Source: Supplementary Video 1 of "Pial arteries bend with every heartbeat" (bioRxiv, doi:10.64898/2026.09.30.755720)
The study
The authors image the cortical surface of awake, head-fixed wild-type C57BL/6JRj mice, 12 months old, through a chronic cranial window over the left barrel cortex. They measure how pial arteries and veins move during the heartbeat, separating whole-field movement, diameter change and sideways displacement of the vessel's centre line.

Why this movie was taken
It shows raw camera data from one recording, before any processing. Wide-field one-photon fluorescence of intravenous FITC-dextran (70 kDa), which labels the blood plasma, so vessel lumens appear bright (greyscale). There is a single panel, cropped to 200 by 300 camera pixels around one artery; no label in the frames says which vessel is the artery. 300 consecutive frames at about 100 frames per second (10 ms each, 3.0 s in all), played ten times slower. Frames are not registered, averaged, filtered or magnified. The median heart rate across the study's animals was 11.4 Hz, so one beat spans about 9 frames. Scale bar 200 µm.

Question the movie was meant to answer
What movement of the vessels, if any, can be seen by eye in unprocessed frames, and does it differ between vessels?

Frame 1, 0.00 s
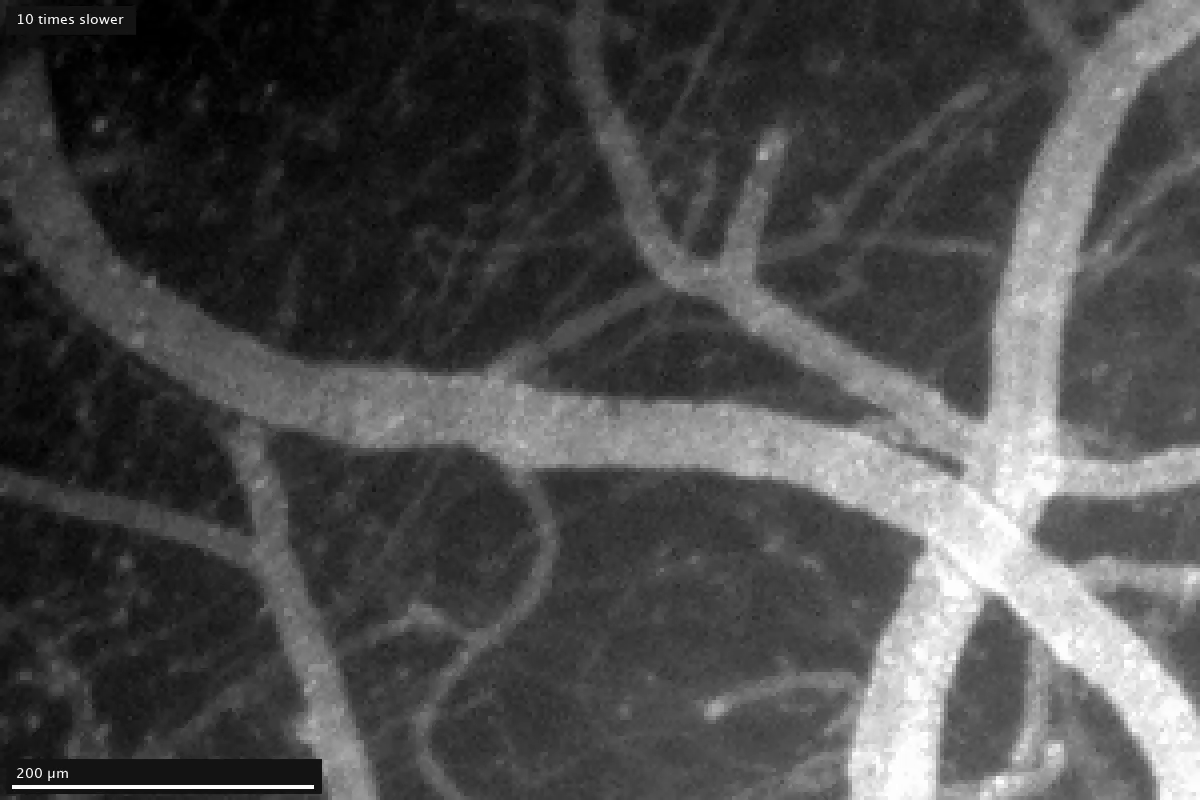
The pial vessels lie on the cortical surface in cerebrospinal fluid beneath the arachnoid, feeding and draining the barrel cortex below. FITC-dextran stays in the plasma behind an intact endothelial barrier, so it outlines the lumen, not the muscular wall. Here it fills a connected network with dark tissue between, and no obvious leak.

The long, smoothly curving trunk, about 45-50 µm wide, is probably the artery: it keeps an even calibre and its edges continue across the other large vessel, as pial arteries commonly cross over veins in mice. The crossed vessel, which several branches join near the crossing, is probably a vein. This assignment rests on shape alone, since flow direction is not visible. The extra brightness at the crossing fits two plasma columns adding along the light path.

Each heartbeat sends a pressure wave into the arteries; much of it is damped before blood reaches the veins. A pulse could widen an elastic artery, but it could also push a curved, loosely tethered segment sideways, while brain motion would carry all vessels together. Comparing the two trunks over successive beats, each about nine frames, should help separate these. This single frame shows perfused, open vessels at an unknown cardiac phase, and no motion yet.

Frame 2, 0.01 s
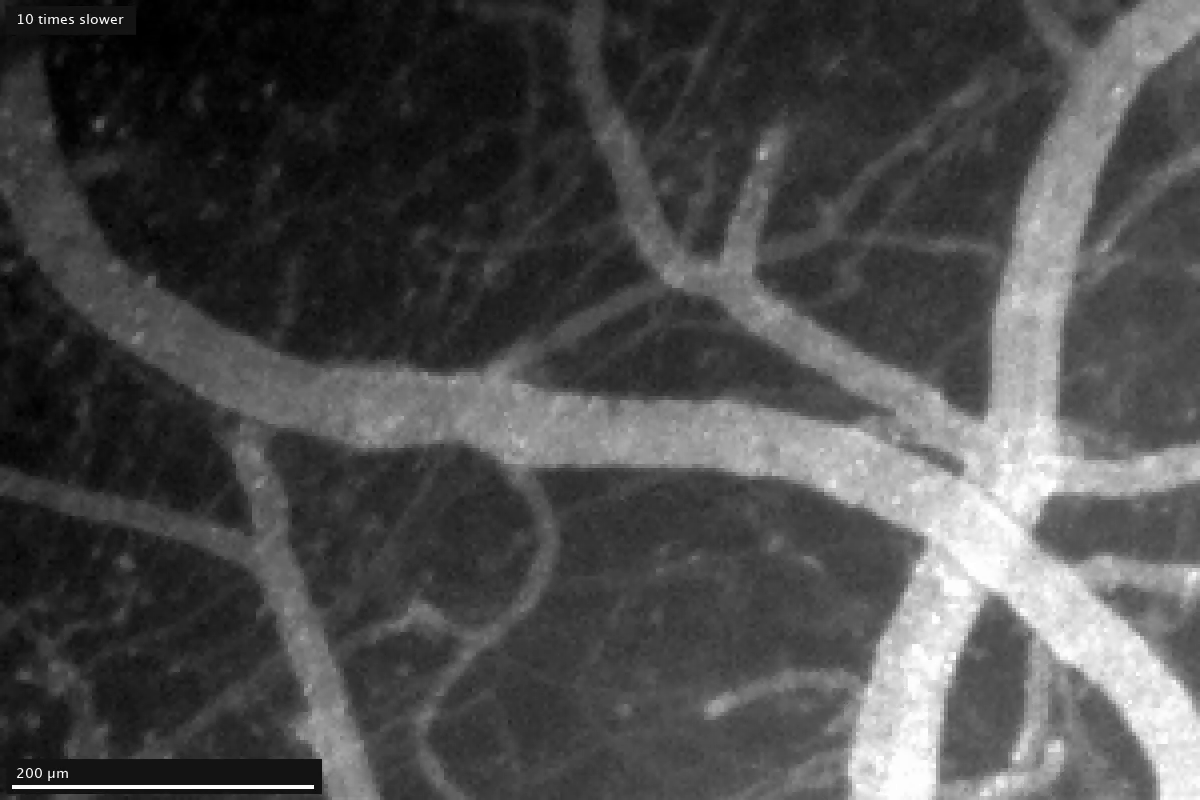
The probable artery is already moving in these 10 ms. Measured against the surrounding tissue, its far bend shifts about 1.4 µm toward its convex side, and the bend near the crossing shifts about 0.6 µm toward its own convex side. Its two edges move together, so the lumen is displaced more than widened. The probable vein moves no more than about 0.2 µm, which is within noise. The shift is too small to be obvious by eye in a single step.

A quick outward push confined to one trunk fits the start of a systolic pulse, because pressure and flow momentum in a curved, loosely held vessel load the outside of its bends. One step cannot show a rhythm, so this remains probable.

The fine grain inside the lumens also changes. Red cells exclude the dextran, and cortical arteriolar flow in awake mice can reach 49 mm/s [PMC9191662], so cells may travel tens to hundreds of micrometres between frames. Camera noise would also reshuffle the grain, so it cannot show flow direction.

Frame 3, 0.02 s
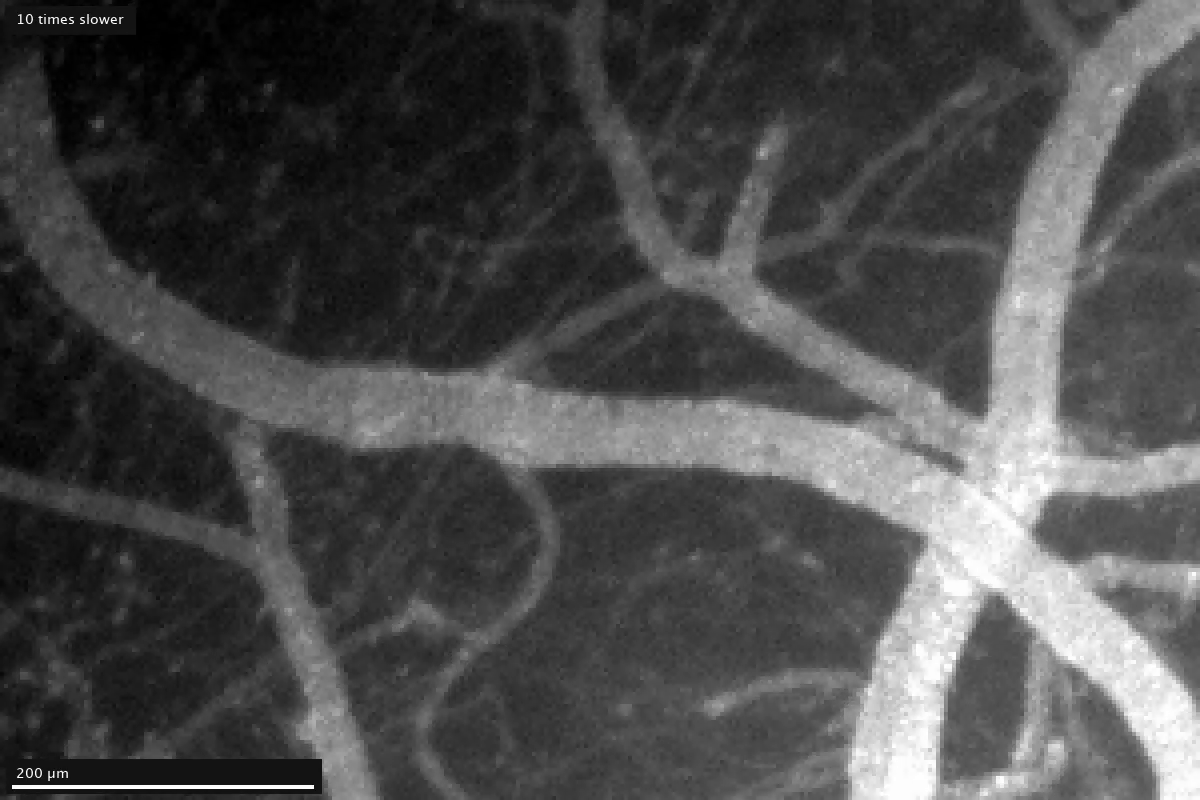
The probable artery's far bend reaches its outermost position, about 1.7 µm from where it began, and its outward speed has dropped sharply. The bend near the crossing holds its smaller outward shift, while the probable vein stays within about 0.1 µm of its place relative to the tissue. A rapid push that is over within about 20 ms fits a systolic upstroke in the artery, although only one such push has been seen.

The artery's calibre does not change detectably. In other work, heartbeat-driven pulsation is about 1-4% of arterial diameter peak to peak [PMC7308311], or 0.5-2 µm for a vessel this wide, so a small widening could go unseen in one beat.

A thin dark line borders the artery where it crosses the vein. It may be the unlabelled muscular wall, or a narrow fluid-filled space, interrupting light from the plasma beneath. That modestly supports an artery on top, though refraction at a curved vessel edge could look similar. Faint changes among the fine vessels could be passing red cells or camera noise.

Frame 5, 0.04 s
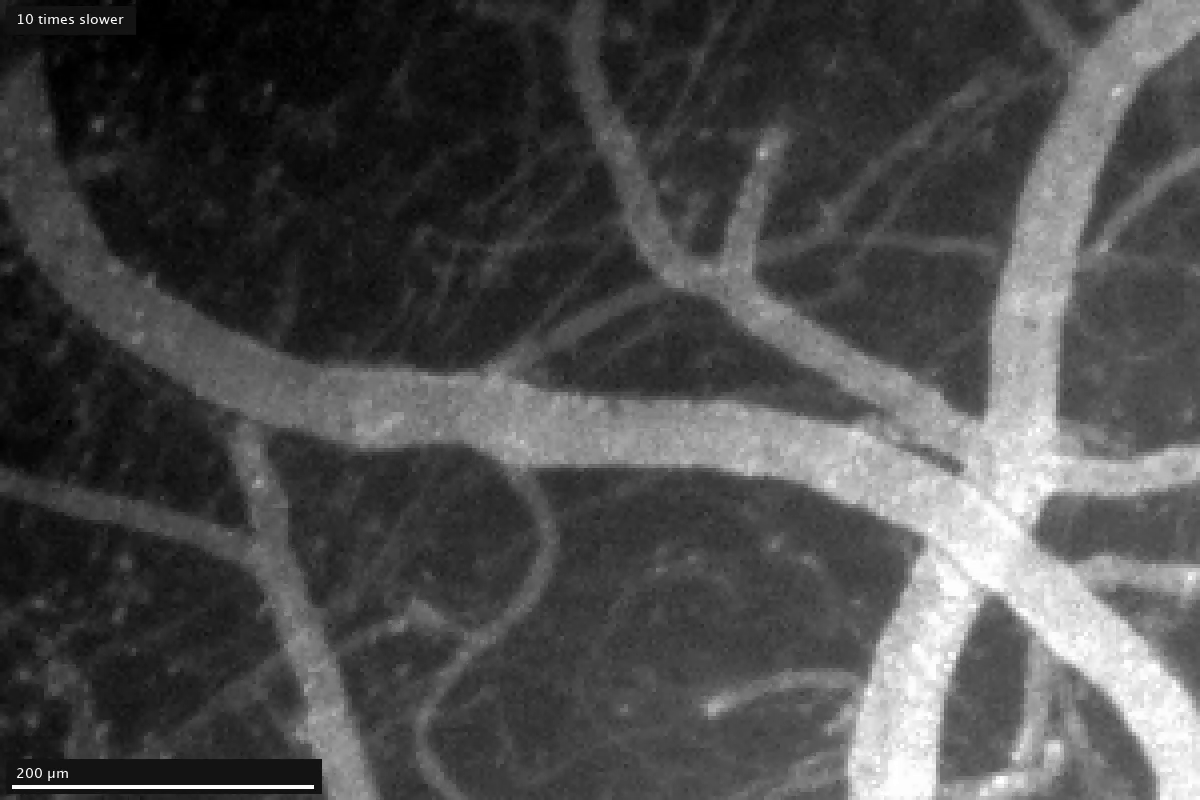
The probable artery's far bend has begun to recoil, moving about 0.5 µm back from its outermost position, while the bend near the crossing is still held outward. The probable vein remains in place relative to the tissue. A slow return after a fast push fits pressure falling after systole, with the curved wall springing back.

At the crossing, the artery's lower border may cover slightly more of a bright patch in the vein's plasma. The whole field shifts in the same direction by about 0.3 µm, so a small movement of the brain or head explains this better than an arterial nudge does.

The dark line bordering the artery over the vein is clearer, now on both sides, which supports the artery lying on top. Fine vessels also look crisper, perhaps from a small change in tissue depth, or simply from video compression. A cardiac movement should reverse fully and recur about every nine frames.

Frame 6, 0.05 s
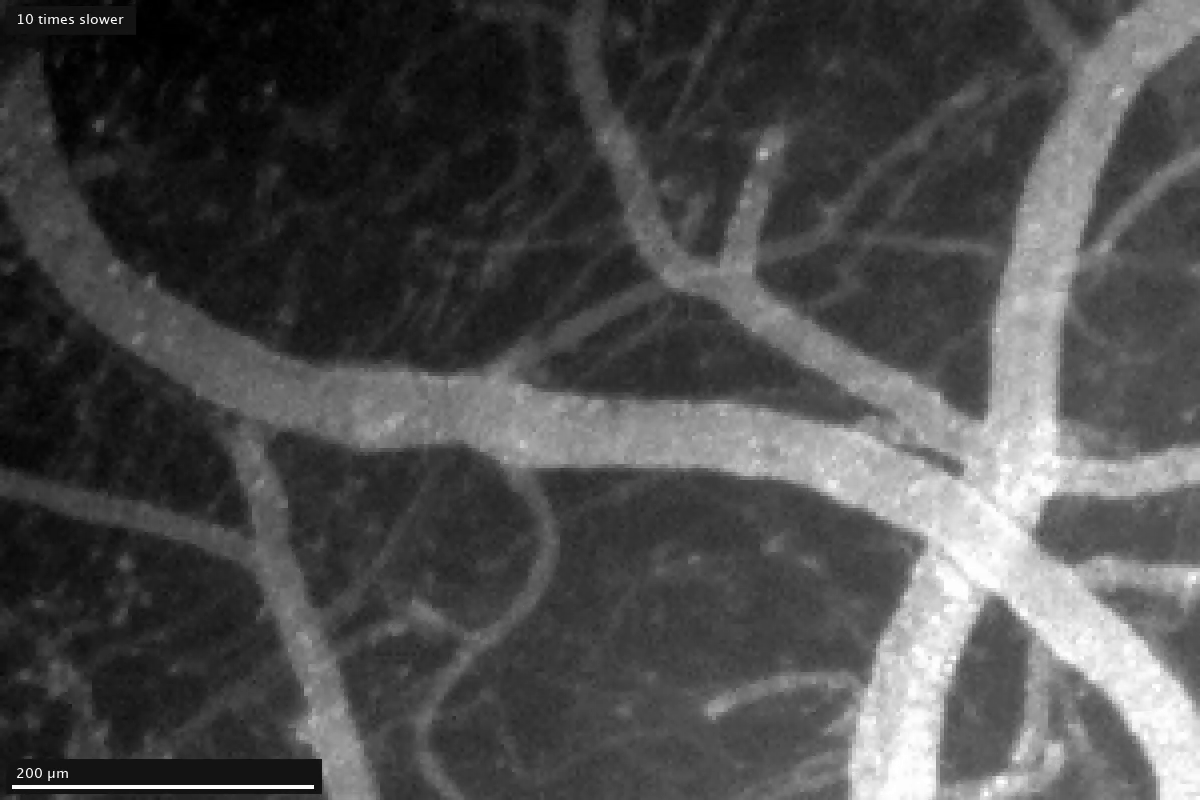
The probable artery continues its slow recoil. Its far bend is now about 0.8 µm back from its outermost position, with calibre unchanged, while the bend near the crossing is still outward and the probable vein shows no matching movement. At the study's median heart rate just over half a beat has passed, so the fast systolic push probably came at the start of the movie and this is the diastolic return.

The bright patch of the vein's plasma beside the artery's lower border looks about as exposed as before. The whole field has shifted by another 0.6 µm in this step, and such common movement makes that border a poor guide to what the artery itself does.

Some fine vessels, such as the thin ones between the lower branches, appear more continuous. Plasma gaps between passing red cells could cause this, but compression could too, so it is not evidence of changed flow.

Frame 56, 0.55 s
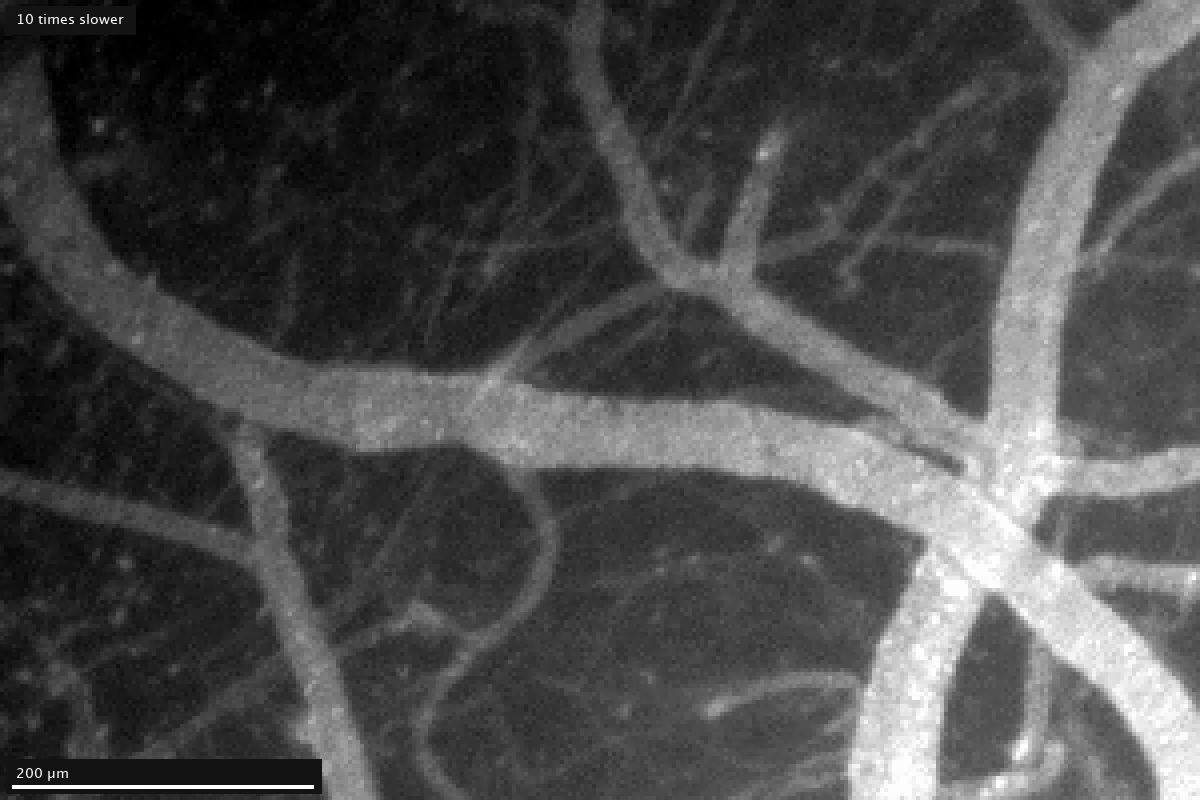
The probable artery sways sideways with every heartbeat, and the probable vein does not. Over six beats at about 11 Hz its far bend moves out and back by roughly 2-2.5 µm, with a fast outward push and slower return, like the arterial diameter waveform measured elsewhere [PMC6242982]. The bend near the crossing moves in step by about 1.5-2 µm toward its own convex side, while the straighter stretch between them hardly moves. The lumen widens by at most about 0.5 µm, and the vein follows the beat by less than 0.2 µm. The movement is therefore mainly a bending of the artery. Mean calibre is unchanged.

Blood also passes visibly through a fine vessel beside the vein. Three bright strands, probably plasma stretches with few red cells, travel down it at about 0.8 mm/s. They cross the vein's upper side branch near 0.17, 0.32 and 0.49 s and reappear on the far side, moving toward the artery. The vessel therefore crosses this branch without draining into it. The first two strands also pass across the artery, so the fine vessel may lie above both, perhaps in the meninges. The strands stay narrow and move on, which argues against leakage.

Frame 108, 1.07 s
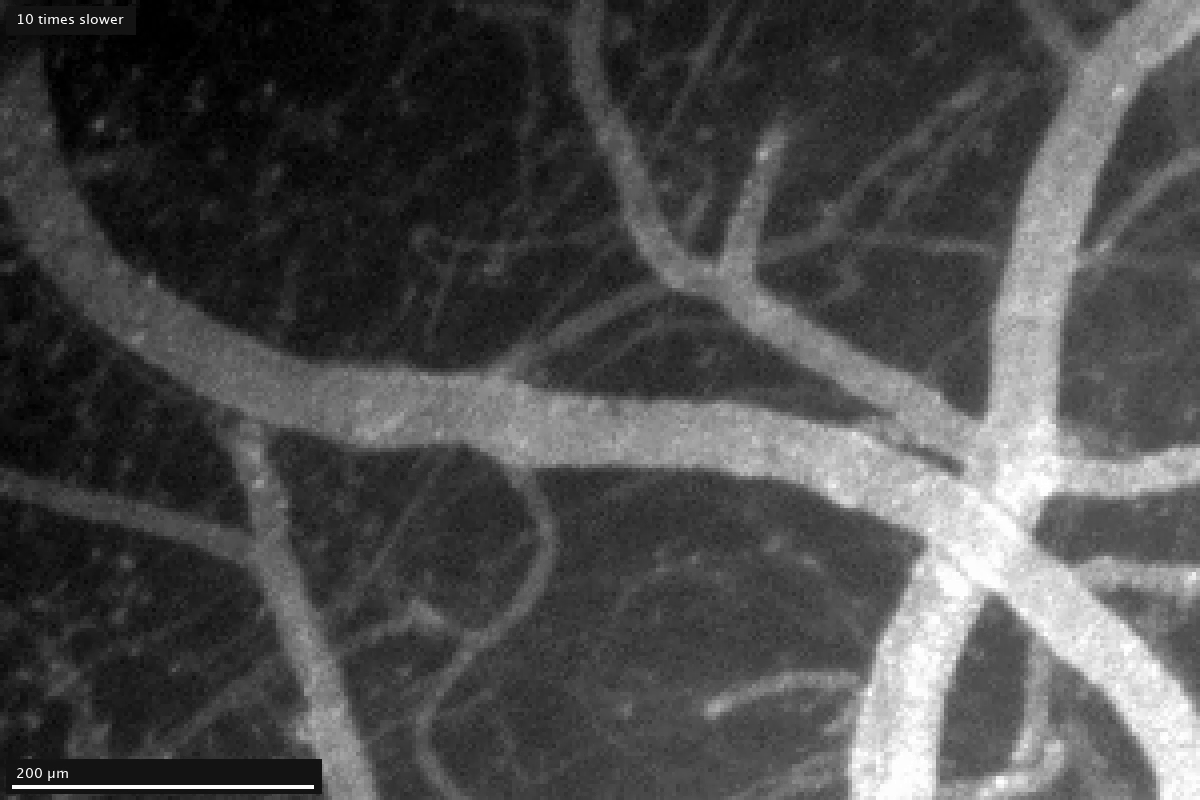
The probable artery keeps swaying with each heartbeat, now a little more slowly. Five pulses pass at about 10.3-10.6 Hz, against about 11 Hz before. In the latest beat the far bend jumps about 2.9 µm outward between 1.00 and 1.03 s, then has recoiled by about half by 1.07 s. The bend near the crossing moves outward with it, while the probable vein stays within about 0.4 µm. Slightly longer filling between beats may allow a larger arterial swing. Each pulse returns to its start, so vascular tone and mean position are steady.

A fourth bright strand runs through the fine vessel beside the vein. It crosses the upper side branch near 0.80 s and the artery near 0.9 s, in the same direction as the earlier three, then clears. The channel is dark by 1.07 s, which fits a passing plasma-rich stretch rather than leakage, which should leave a spreading haze.

Elsewhere, a thin strand below the branch linking the upper vessels to the artery is now clearer. Red-cell spacing in small vessels probably varies this way, though a slight focus change could contribute.

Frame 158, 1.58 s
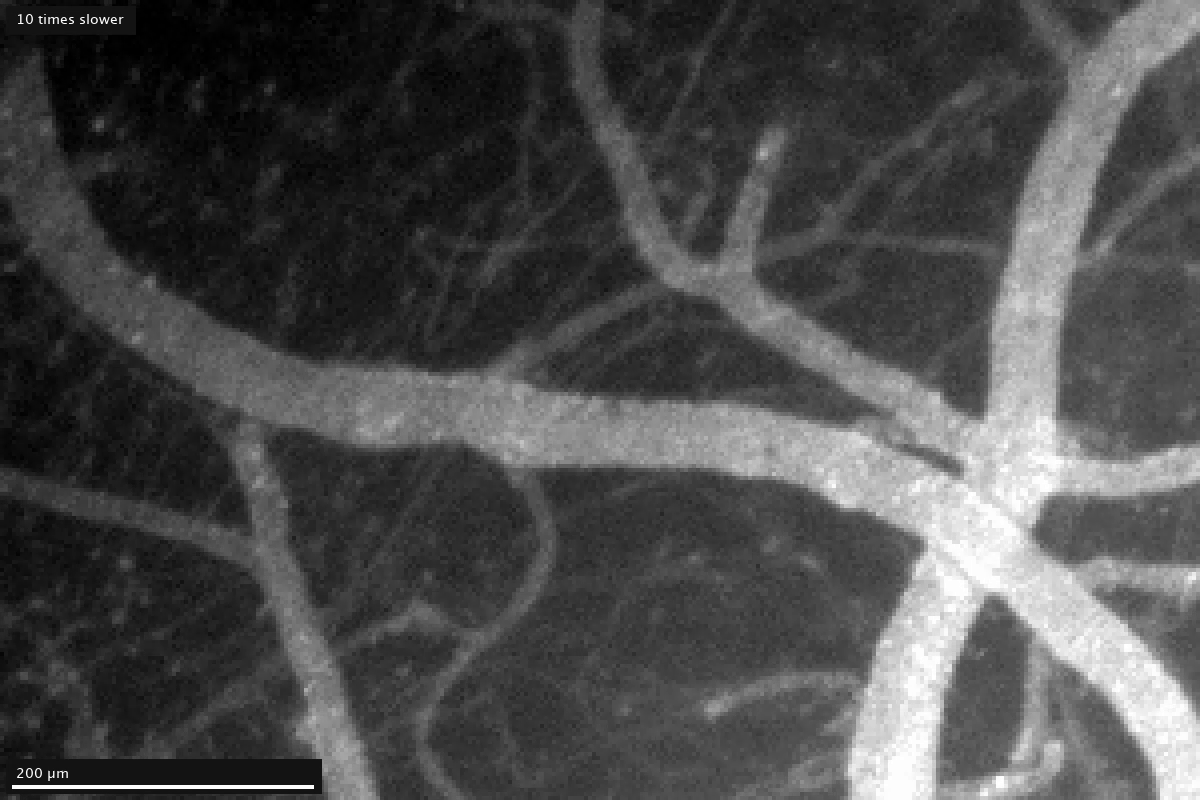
The probable artery goes on bending with each beat while the probable vein does not. Five more pulses pass at about 10.3 Hz. In the latest one, both bends move toward their convex sides together from 1.49 to about 1.53 s, the far bend by about 2.8 µm, and both return by 1.58 s. The vein drifts by less than 0.2 µm over the same beat. An arterial pulse explains this contrast better than brain motion, which would carry both trunks. Neither trunk shows sustained dilation, constriction or drift.

Bright specks in the tissue beside the artery's far bend keep their places, so the far bend moves while the brain next to it stays nearly still. Because they stay put, the specks are not circulating cells; they may be capillaries seen end-on, perivascular macrophages holding dextran, or lipofuscin autofluorescence in these 12-month-old mice.

The thin strand below the linking branch, clearer at 1.07 s, has faded again. That reversal fits changing red-cell content in a fine vessel, though a small focus change remains possible.

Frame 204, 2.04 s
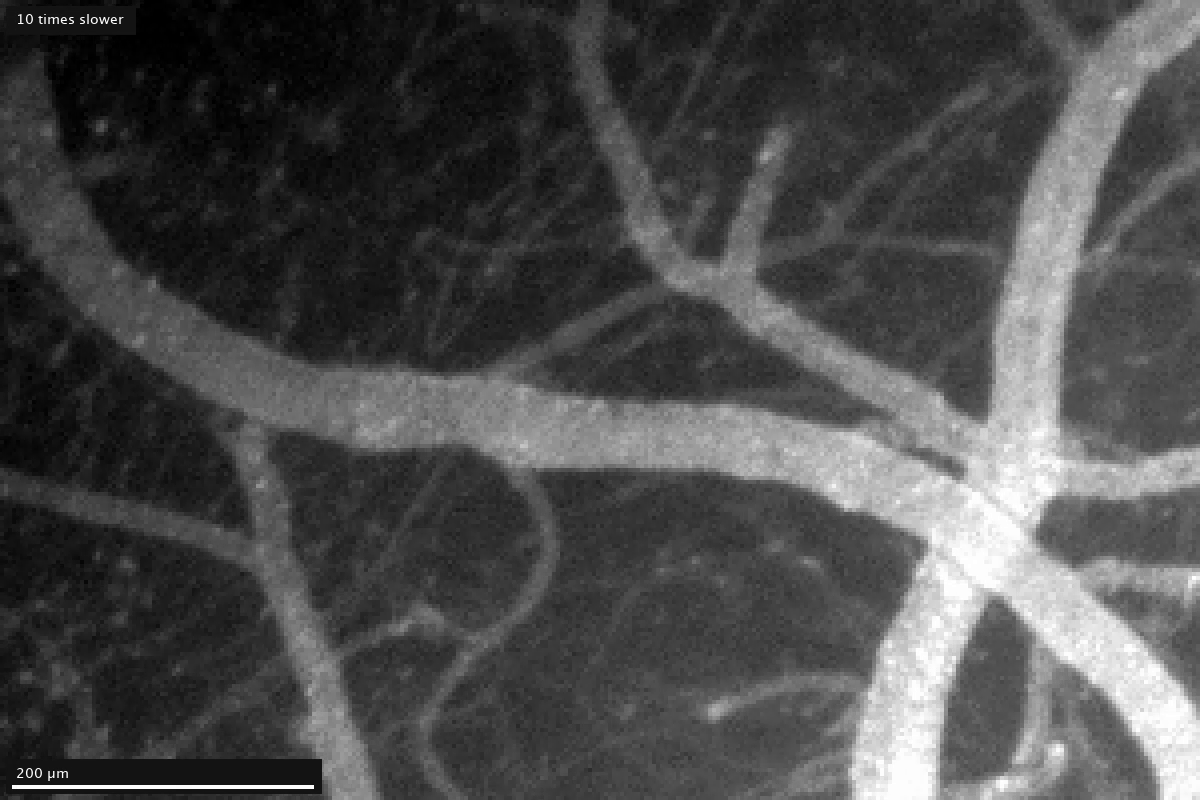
The whole preparation shakes. From about 1.74 s both trunks, their branches, the fine vessels and the tissue specks swing together at about 22 Hz, up to about 6 µm peak to peak and mainly across the artery's middle stretch. The largest swings come between 1.77 and 1.92 s, and shaking continues at 2.04 s. Because everything moves as one, this is displacement of the brain or head relative to the camera, not a vascular response. It runs at about twice the heart rate, so it is not the pulse either. A muscle twitch that sets the head mount ringing is likely; brief whisking in mice comes with whole-body twitches [PMC13326863].

Beneath the shaking, the artery's far bend still sways with each beat relative to the tissue. The beats come closer together, about 90 ms apart against about 97 ms before, so the heart may be speeding up with arousal.

The dark gap between the artery and the converging branch looks slightly thinner at 2.04 s. It falls within the shaking, so motion blur is more likely than an arterial nudge. Mean calibre of both trunks is maintained.

